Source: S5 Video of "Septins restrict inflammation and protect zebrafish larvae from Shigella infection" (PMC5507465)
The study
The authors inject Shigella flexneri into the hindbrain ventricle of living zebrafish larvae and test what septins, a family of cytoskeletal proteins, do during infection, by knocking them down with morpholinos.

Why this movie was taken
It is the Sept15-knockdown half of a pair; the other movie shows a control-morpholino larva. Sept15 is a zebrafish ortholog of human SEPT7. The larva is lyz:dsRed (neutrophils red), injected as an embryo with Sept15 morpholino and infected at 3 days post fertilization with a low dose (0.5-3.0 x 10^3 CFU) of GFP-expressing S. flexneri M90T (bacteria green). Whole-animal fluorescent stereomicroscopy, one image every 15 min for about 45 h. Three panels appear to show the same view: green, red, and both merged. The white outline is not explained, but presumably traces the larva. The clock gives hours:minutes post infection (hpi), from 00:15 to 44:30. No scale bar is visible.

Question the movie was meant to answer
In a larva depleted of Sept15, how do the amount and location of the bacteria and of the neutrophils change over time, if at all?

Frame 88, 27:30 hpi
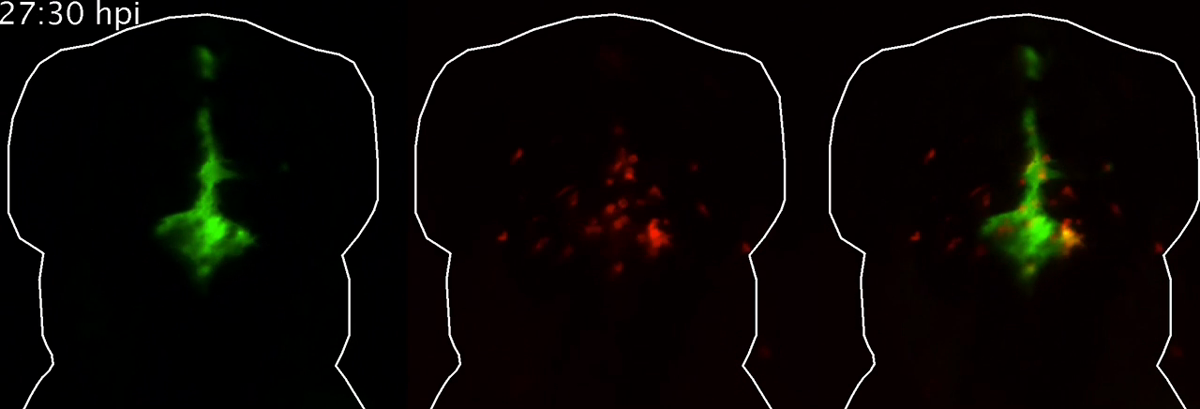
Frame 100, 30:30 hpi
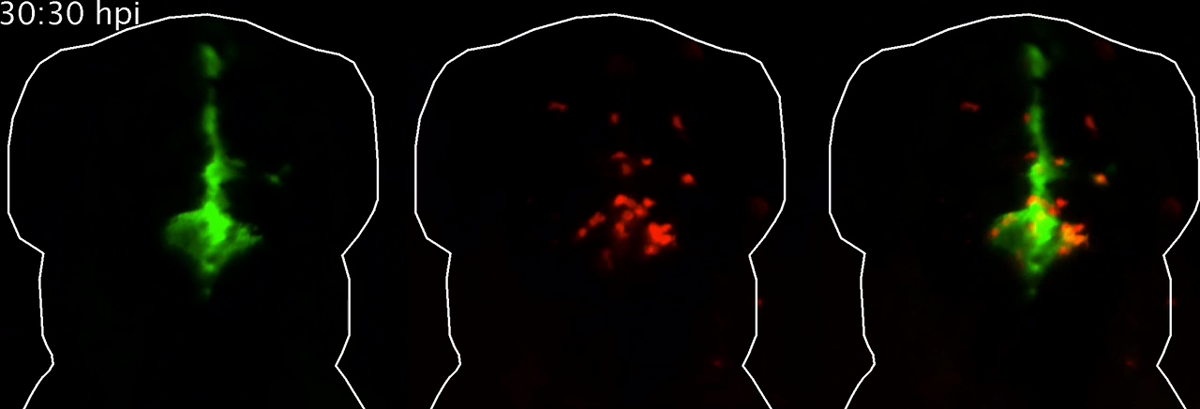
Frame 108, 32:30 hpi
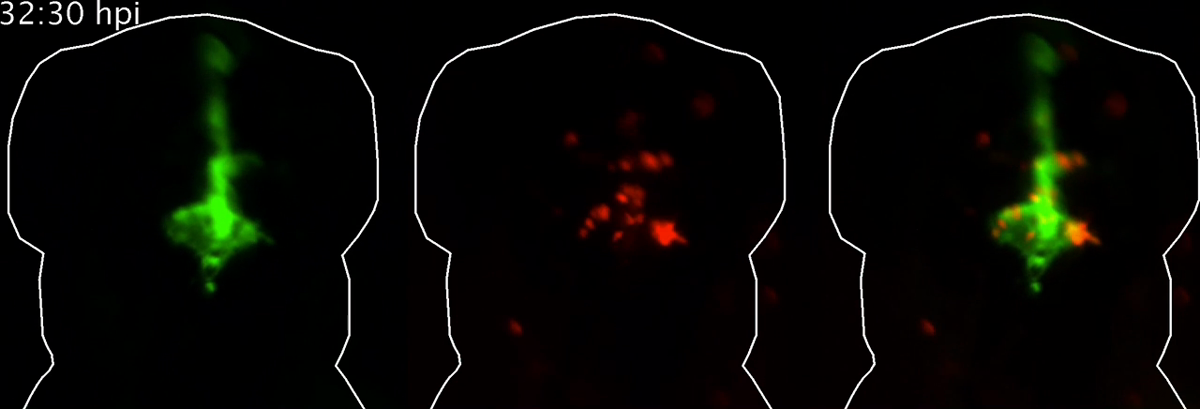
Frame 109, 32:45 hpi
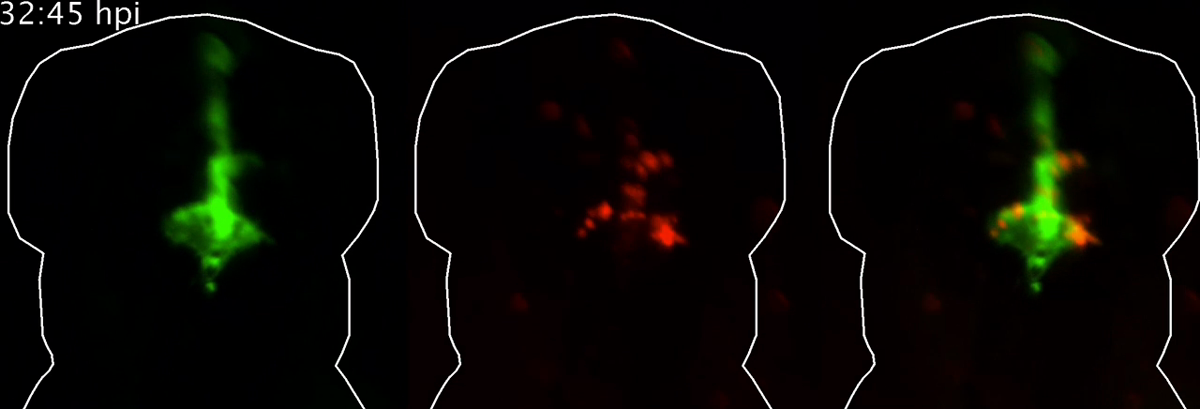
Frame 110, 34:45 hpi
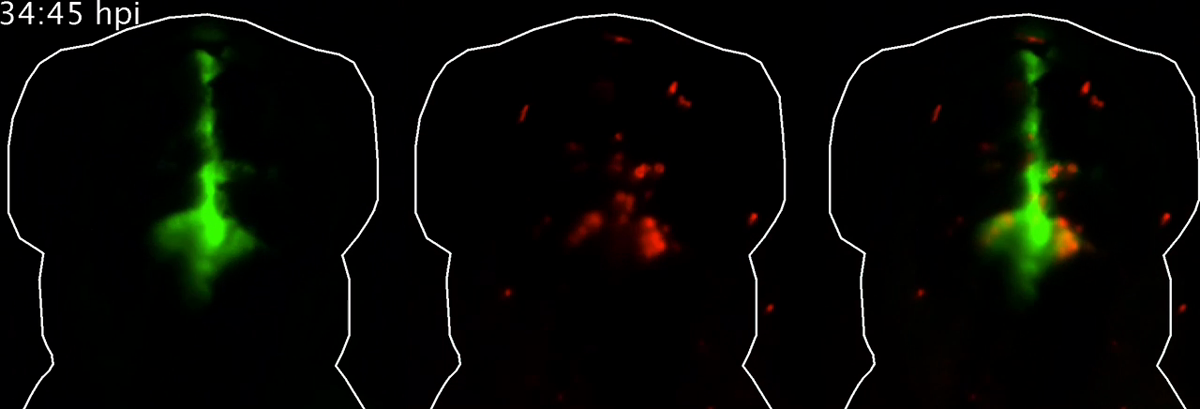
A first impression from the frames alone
Early 'escaped' Shigella spot lies where the tip of a later bacterial side arm forms. Seen: an isolated GFP spot lies well lateral to the midline from about 27:30 to 30:30 and fades by about 31:30. A faint strand toward that area appears by 36:00. By 39:15 to 42:15 it is a lateral arm whose bright tip sits, by eye, at about the same distance and angle from the column junction as the early spot. A fainter strand appears on the opposite side at 36:00 to 36:30. Inference: the spot and arm may belong to one pre-existing channel, such as a lateral ventricular recess, tissue cleft or vessel, which bacteria seeded, seemed to lose and then refilled. This competes with the notes' reading of an independent escape carried off by a neutrophil. Transient clearance followed by recolonisation would mean that local neutrophil success does not last.

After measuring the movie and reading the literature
Early bacterial spot beside a later side arm
In one infected zebrafish larva, a bacteria-carrying neutrophil briefly stopped where a bacterial side arm later grew, and a faint green trace stayed nearby after it left, but whether a pre-existing brain channel was emptied and refilled was not tested.

What could not be tested comes first. There is no ventricle dye, vessel marker, depth or measure of bacterial survival, so this movie cannot show that a channel was seeded, emptied and refilled. The one test available, whether signal already ran out to the later arm's knob before the spot, came out weak. Green on the arm's axis close to the column exceeds the rows beside it in 20 of 20 frames from 20:30 to 25:15. But it reaches further out in only 3 of 20, has red cells nearby in 12 of 20, and fades outward much like glow beside the column's neck. I therefore withdraw an early strand and call it a short stub.

What is seen, in one larva: the early spot is two things. A faint patch appears by about 26:00 and lasts to about 31:00, with a red cell on it in its first hours. A much brighter spot beside it, in 5 of 5 frames from 30:00 to 31:00, coincides with a neutrophil carrying green signal. It seems to come from the column edge and move back. Four equally isolated red cells carry almost no green, so this is not bleed-through.

After registration, the bright spot lies 5 px from the knob of the later arm, near the error of the alignment. The faint patch, the longer-lived part of the reader's spot, lies 14 px away, which counts against 'same position'. When the neutrophil has gone, a very faint separate peak remains in 9 of 9 frames to 35:15, with red at most 4 in 8 of them. 'Cleared' is therefore too strong. The arm then grows, but its signal does not rise steadily from the start, and its outward lengthening fits new invasion as well as channel filling.

Other larvae help little. The control in S4 shows no such arm in the frames viewed, and three confocal movies do not identifiably include the junction. One high-dose, non-morphant larva in Fig 1D has a lateral wing and trailing dots at 0 hpi. This is the best hint of a pre-existing space, matched only by eye; it could be ventricle, vein, surface or needle tract.

The passages read do not discuss the arm; Fig 2D pictures a faint streak. Figs 3, S2 and S3 do not show it. The nearest opened paper reports pneumococci outlining ventricular contours in zebrafish. What remains new is small: one timed case of a loaded neutrophil stopping where an arm later forms.

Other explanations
(a) Escape carried by a neutrophil. Seen for bright spot B only, in 5 of 5 frames; the cell appears to come from and return to the column. As a full account, with the arm arising separately: 20%. It does not explain the residue after the cell has left.
(b) A vein or the meningeal/subarachnoid space: not excluded. The trail in Fig 1D reaches the head edge, which also fits surface leakage or a needle tract. This competes over the identity of the space: 35% if there is one.
(c) New outward invasion of brain tissue from the column, with the spot nearby by chance: 15%. The stub lengthening from the column (frames 110-117) fits this as well as it fits channel filling. Against it: B lies in the 7% of the lateral zone that the arm later covers, but that is one event.
(d) Focus, tilt or registration artefact: 5% for the disappearance (no jump at frames 102-104), but it may explain part of the 14 px A-K offset or of the 5 px B-K agreement.
(e) Red bleed-through for B: rejected by 4 isolated red cells.
(f) Patch A moved, engulfed, dimmed or died: cannot be separated.

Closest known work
PMC4992281 (passages opened) is the nearest: pneumococci injected in the zebrafish hindbrain ventricle spread through the subarachnoid space 'delineating the ventricular contours'. Same: bacteria outline pre-existing fluid spaces. Left as new: only a time-resolved case, in one larva, of a loaded neutrophil stopping at the site of a later side arm.
PMC5507465 (source, passages and figures opened): same larva; the arm is visible but not discussed in the passages read.
PMC10184671 (passages opened): Shigella dissemination from the HBV into the spinal cord, about 15% for S. flexneri; different route.
PMC2791086 (opened): ventricle dye method, example at 25 hpf, so it does not establish a lateral wing at this age.
PMC10582909 and PMC7447064 (abstracts only): persistent Shigella in zebrafish; phagocyte-carried Candida.

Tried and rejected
Outer patch A and arm tip at one position: rejected (14 px). Complete loss by 31:30: rejected (residue in 9 of 9 frames 104-112). Bleed-through for B: rejected. Focus change as cause of the fade: rejected at frames 102-104. My own earlier claim that a strand predated the spot by 5-6 h and rose monotonically: withdrawn; a per-frame count and a glow comparison show a short stub, red nearby in 12 of 20 frames, far signal in 3 of 20, and a dip at frames 72-90. Repetition in S4, S7, S3, S9: not found or not testable. Exact left-right symmetry: not shown.

